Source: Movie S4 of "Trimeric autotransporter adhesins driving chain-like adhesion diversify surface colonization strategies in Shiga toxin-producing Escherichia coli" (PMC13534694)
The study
The authors examine the adhesin EibG, which gives some STEC strains a chain-like adherence pattern on host cells. They use live imaging, flow chambers, genomics and mutants to ask what this adhesin does.

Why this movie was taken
It belongs to the flow-chamber experiments. Bacteria, most likely STEC O91 strain JNEC-KY208 with the Shiga toxin gene deleted (Δstx1) and eibG intact, were left to settle on glass for 15 min, then a syringe pump supplied LB medium, entering from the right in the paper's setup. The low flow used was 0.1 µL/s, about 22 µm/s near the surface; whether this file includes a faster flow or added methylcellulose is not certain. Single-panel, label-free phase contrast: bacteria appear dark on grey. The clock reads h:min:s, 00:00:00 to 01:35:40, apparently about 20 s per distinct frame. Scale bar 50 µm.

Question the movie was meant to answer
How do the number, arrangement and attachment of surface-bound bacteria change over time under flowing medium?

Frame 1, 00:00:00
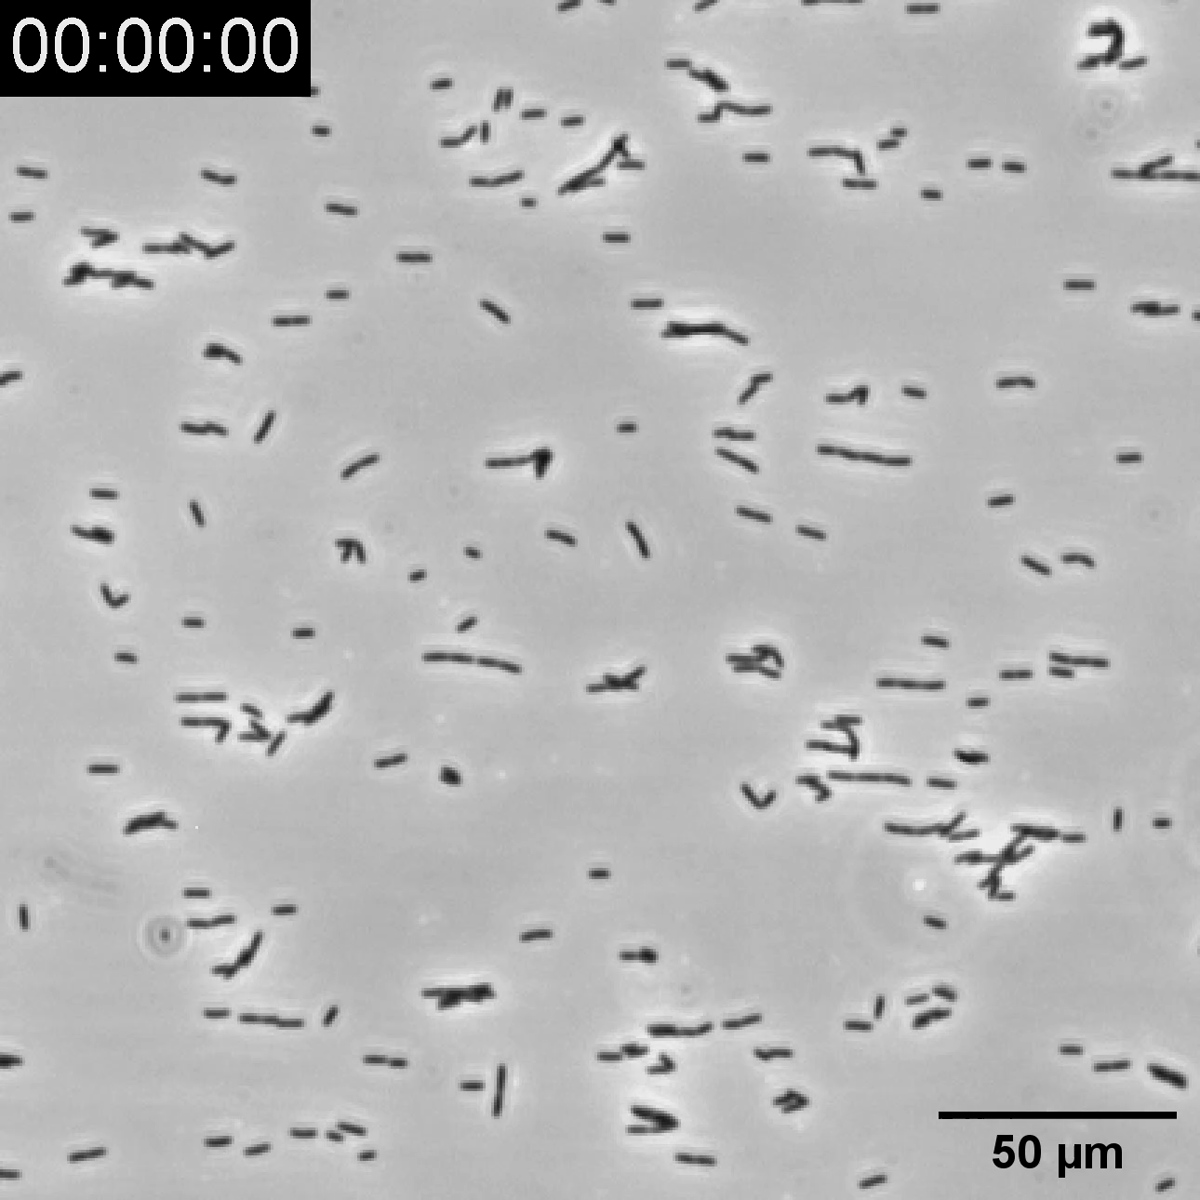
These are Shiga toxin-producing E. coli, probably the toxin-deleted O91 strain with eibG intact, resting on glass while LB medium is supplied. EibG is a trimeric autotransporter adhesin: three identical chains form a fibre anchored in the outer membrane, with the adhesive part held away from the cell. In other work such fibres bind host ligands, abiotic surfaces or neighbouring bacteria, and EibG is linked to chain-like adherence on host cells. Under flow, the number of bacteria on the glass depends on growth and arrival against detachment, while their arrangement depends on whether daughters stay joined after division. The experiment tests that balance.

At the start, the bacteria form a sparse layer with most of the glass still bare. Many are single rods or pairs, but others already lie end to end in straight chains up to about 20 µm long, and some form V-shaped, hooked or small side-by-side groups. Bent chains suggest that cells remain linked at flexible poles after division, though collisions between settled cells could give the same shapes. Many rods and chains lie along the expected flow axis, probably turned by shear before sticking or while held at one point. A single frame cannot show how firmly they are attached, or whether EibG holds them.

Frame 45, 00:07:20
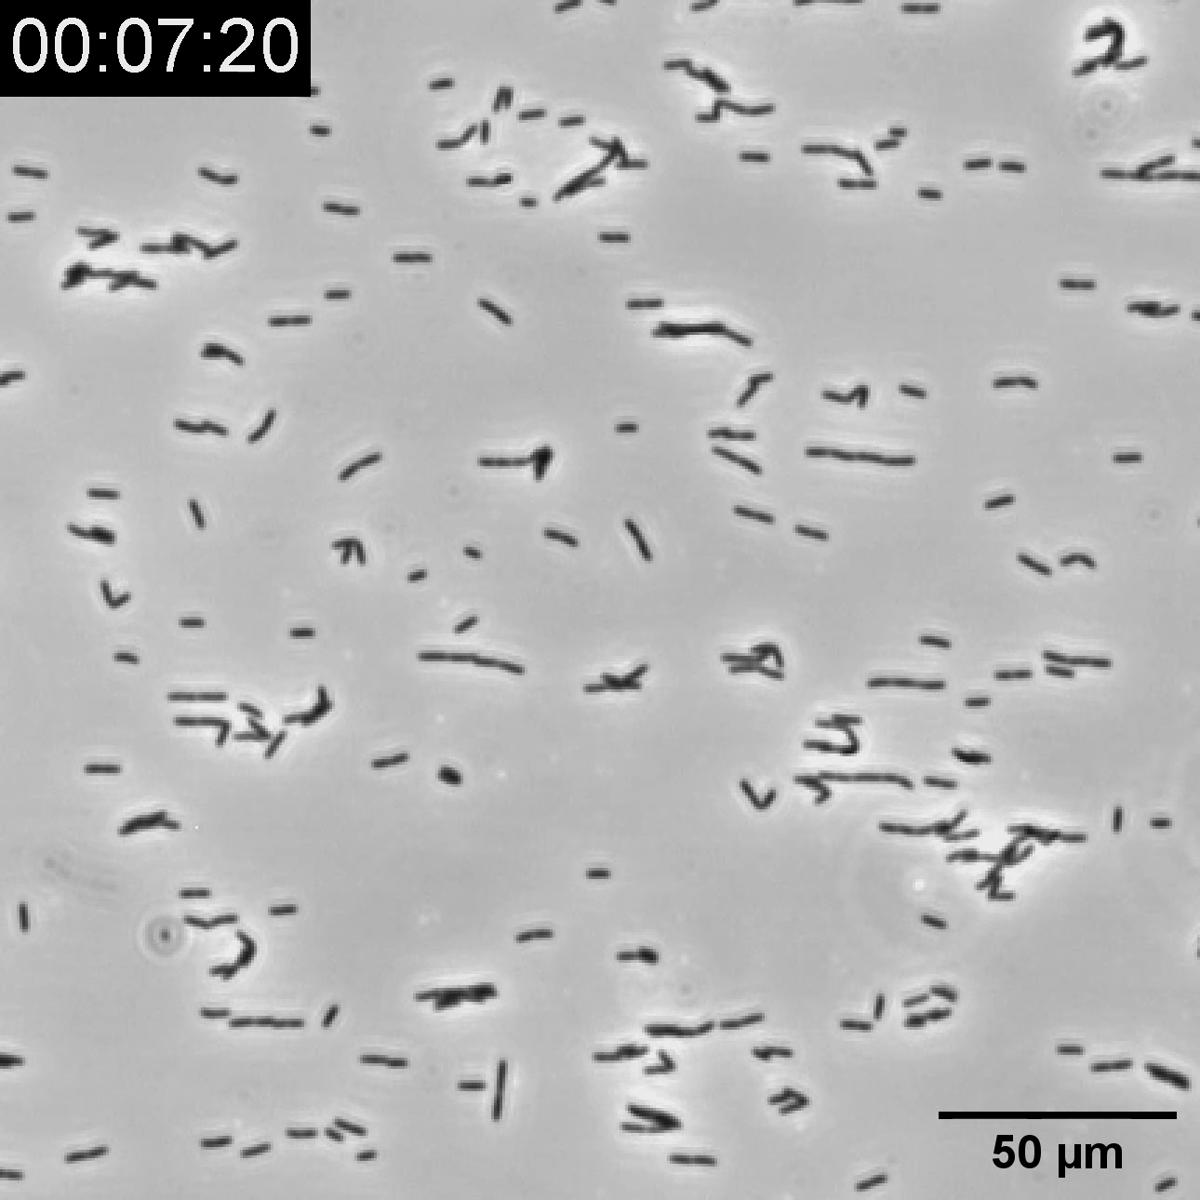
The bacteria are growing while keeping their hold on the glass: longer chains lengthen by roughly 10–20%, with one straight chain going from about 19 to 22 µm. If that pace is representative, mass would double in very roughly half an hour to an hour, plausible for E. coli in LB. I see no clear arrivals or losses, so growth, not recruitment, is adding to the layer.

Many rods and chains aligned with flow extend mostly at the end pointing downstream, assuming the paper's flow direction, while the other end barely moves. Probably they grip more firmly near the upstream end, so elongation pushes the looser part along the glass.

Some chains bend rather than separate: one straight chain becomes hooked within the first 2–3 minutes, and an arm of a branched group swings outward from about 3:40. This strengthens the idea of flexible links between cells, with growth buckling chains held at several points; shear could add to it. Whether EibG forms these links remains untested here.

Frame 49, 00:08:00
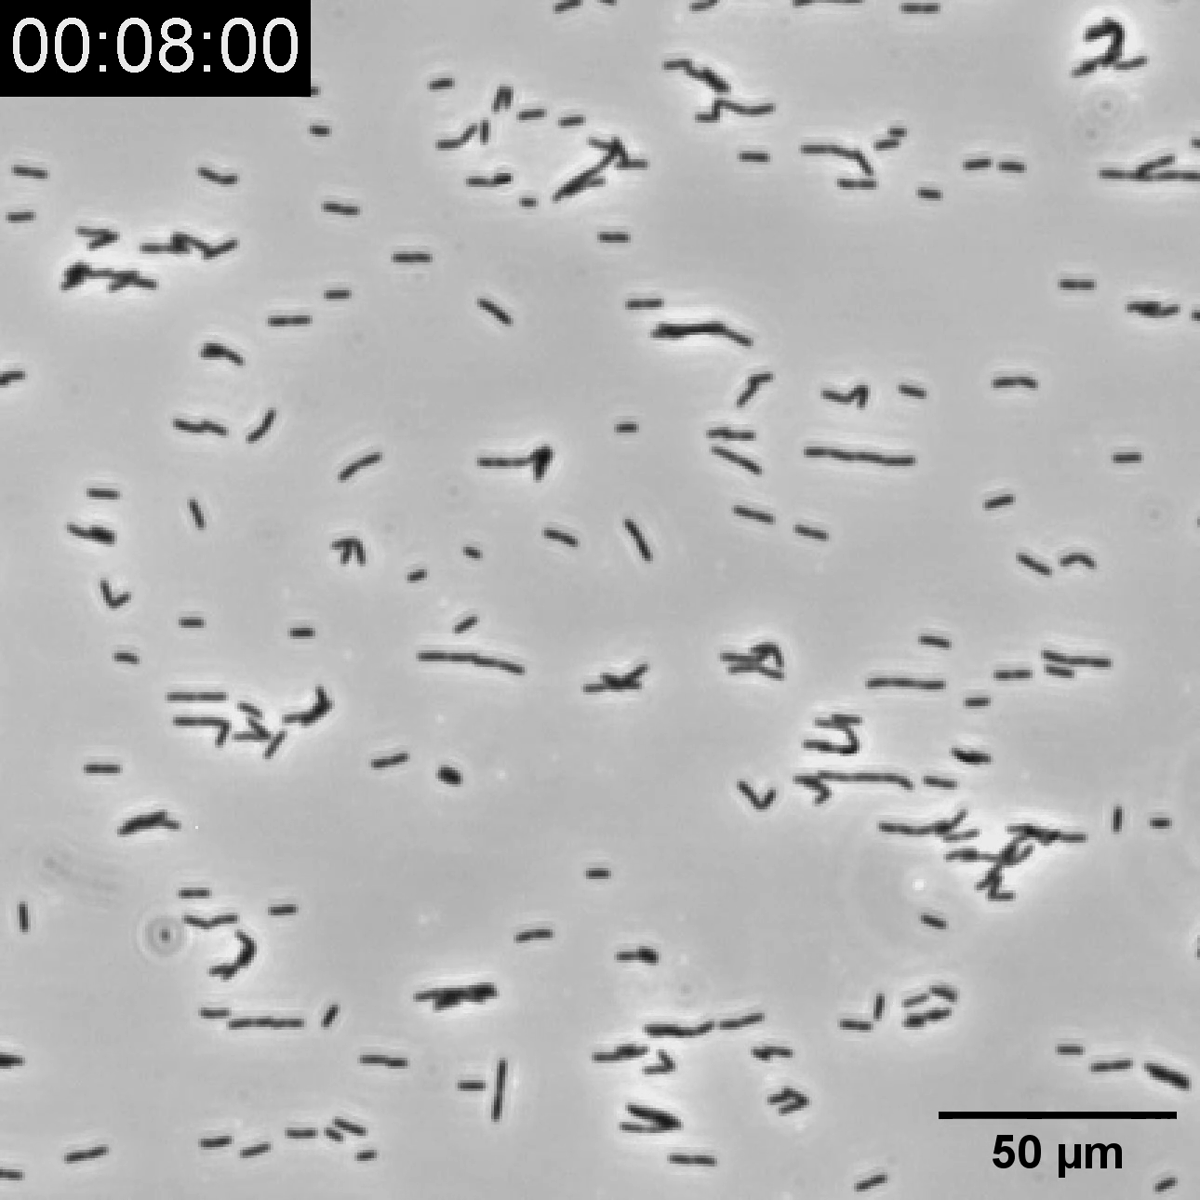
The bacteria hold their places on the glass over these 40 seconds, with no clear division, arrival, loss or rearrangement. Single rods stay put as well as chains and clusters, so attachment does not depend on being in a group. If the flow near the surface is about 22 µm/s, an unattached cell could be carried several hundred micrometres in this time, so the bacteria must be resisting drag through some adhesion, whether EibG or another surface structure.

Little visible growth is expected: at the doubling time estimated earlier, a 22 µm chain would gain only about 0.2–0.3 µm, near the limit of what can be measured here. The bent and V-shaped chains also keep their angles, so the links are not swinging freely in the flow. Probably several cells in each chain touch the glass, and the chains reshape slowly as growth builds up force.

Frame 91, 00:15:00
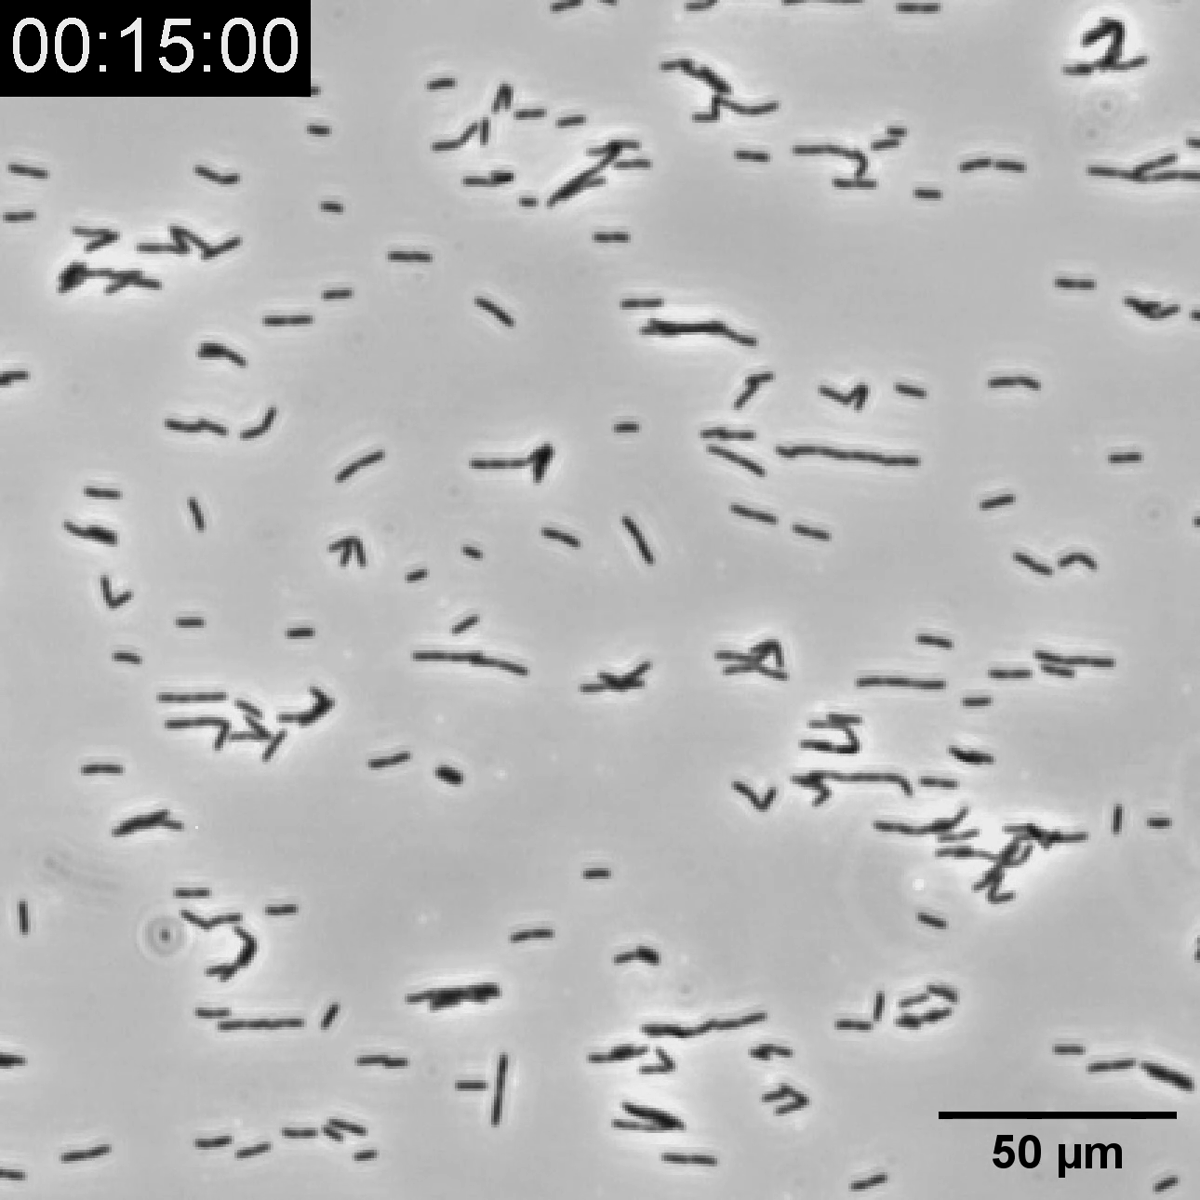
The bacteria keep growing in place, and most of the added length stays in the existing chains. Straight chains gain about 14% in seven minutes, implying a doubling time of roughly 35–40 minutes. They extend mainly at the downstream end while the upstream end stays put, again suggesting a firmer upstream grip.

Growth alone does not explain every change. The long chain measured earlier goes from about 23 to 30 µm, and roughly 3 µm of that appears at its downstream end by 08:30. That step is about one cell long, so probably a folded end cell swung into line, though capture of a drifting cell is possible. Elsewhere, an end cell of a hooked chain curls sharply back late in the interval. These sudden movements fit cells joined at flexible poles, with strain released in jumps.

Attachment is not perfect: at 12:20 one short pair loses its upstream cell within a single ten-second step, while its partner remains. Such losses are rare so far, so growth still outweighs detachment.

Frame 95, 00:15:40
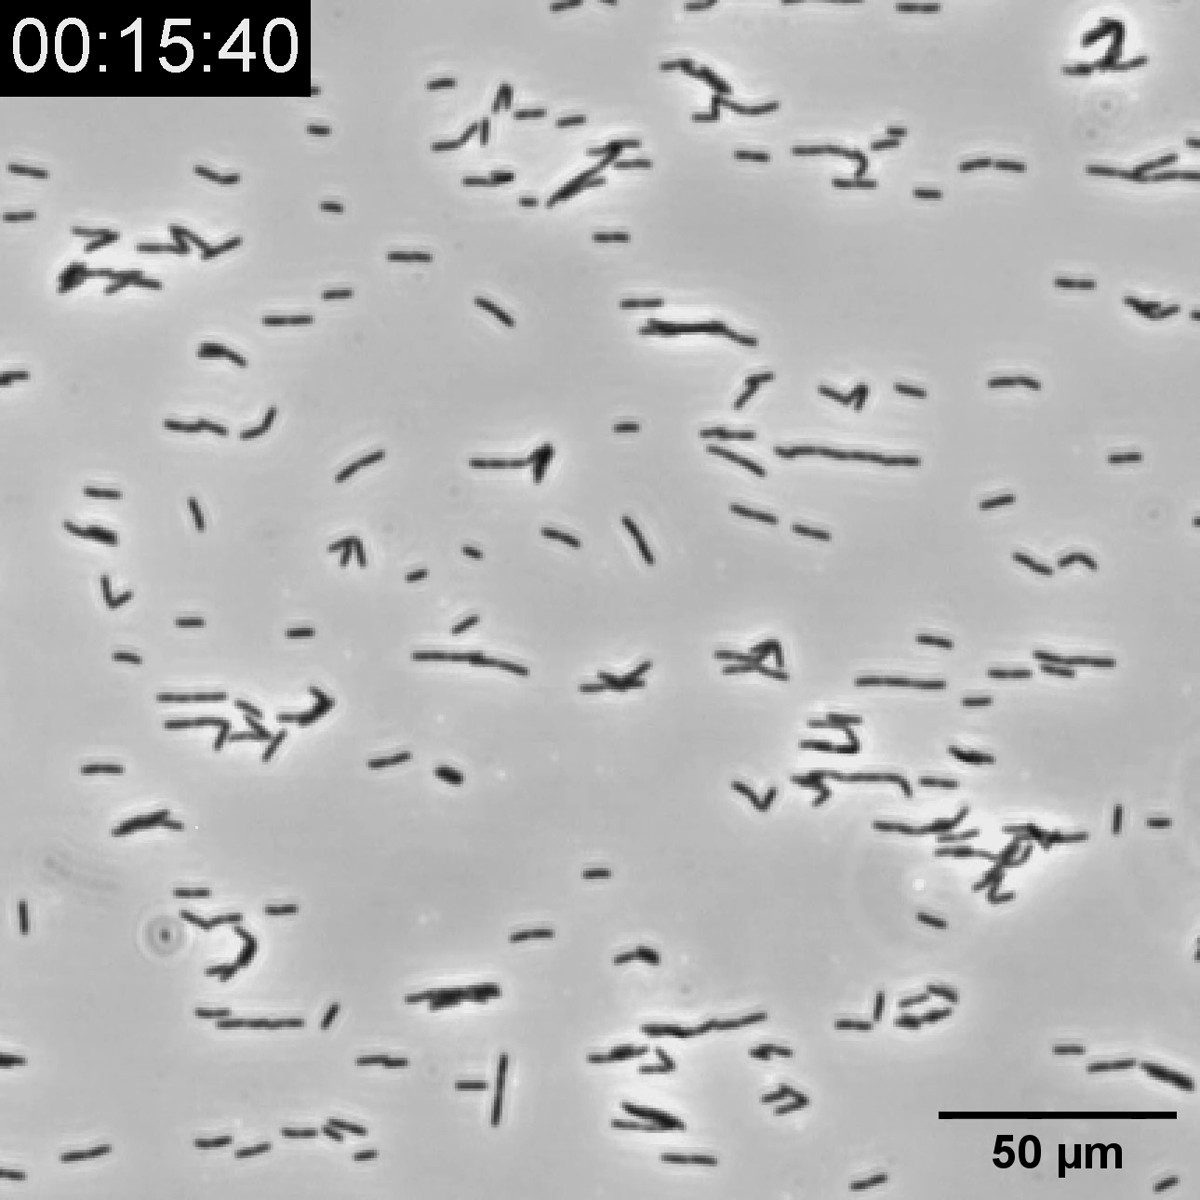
The bacteria keep their grip and their arrangement over these 40 seconds. I see no clear division, arrival, loss or rearrangement, either in single rods or in chains and clusters. The roughly 30 µm chain has no measurable change in length, as expected: with a doubling time of 35–40 minutes it would gain only about 0.4 µm. At 15:20 something out of focus passes as a long streak parallel to the aligned chains, probably carried by the flow well above the glass, and no cell moves or is added.

The pause does add something about the sudden movements seen before. Bent and folded chains, including those with sharply turned-back ends, neither spring open nor keep swinging. A folded cell is therefore probably held in its new position by contact with the glass or with its neighbours, until continued growth builds enough strain for another jump. That would make reshaping a stop-and-go process, although stiff links between the cells could also hold these angles. The stillness does not show whether EibG provides either hold.

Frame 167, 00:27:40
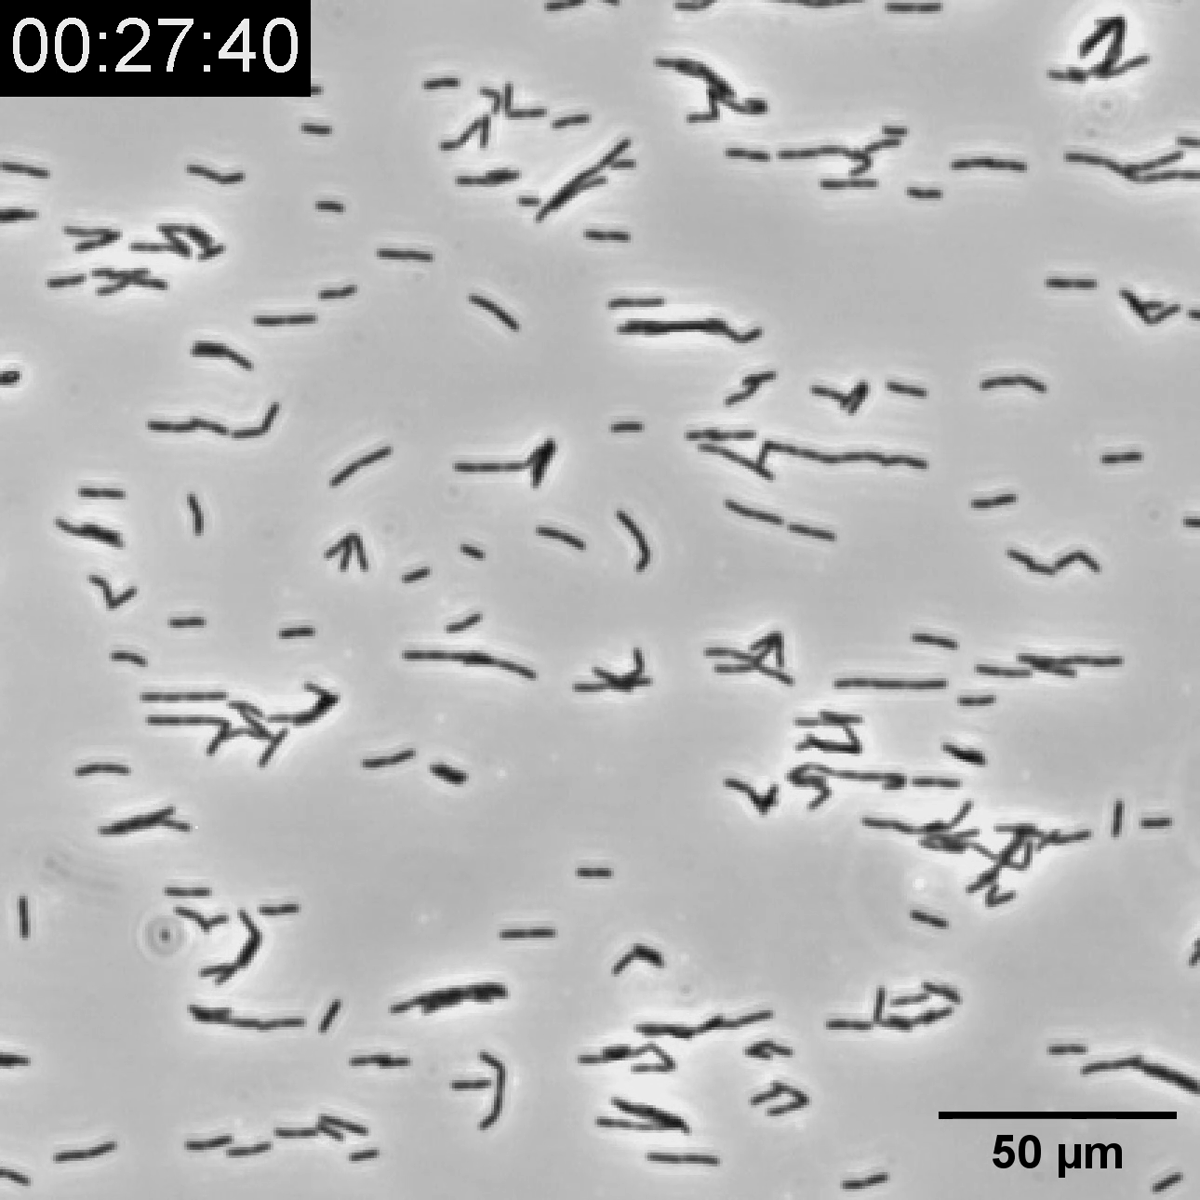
The bacteria keep growing on the glass, and growth is now pushing neighbouring chains into each other. Straight chains lengthen by about 25–30% in 12 minutes, implying a doubling time near 35 minutes, still mainly downstream; one chain adds about 4 µm there.

The long chain shows what happens when this path is blocked. Its downstream tip reaches a neighbouring chain by about 21:40, and by 23:40 its end segment has folded sharply aside, probably buckled at a flexible cell junction.

Attachment fails locally between 22:20 and 22:30. A piled clump loses roughly a third of its cells and a diagonal bundle upstream about a fifth. In the same step a pair elsewhere gains cells alongside it, while a segment lands on another group and is gone ten seconds later. Probably cells freed upstream drifted down, knocking some loose and being caught by others. At 27:00 several chains' downstream ends also swing aside together and return within ten seconds, so a brief flow disturbance shows those ends to be only loosely held.

Two chains lying across the flow bend downstream, and separate chains grow until their ends meet, so apparent length now includes contact between neighbours. Whether EibG makes those contacts stick is not visible.

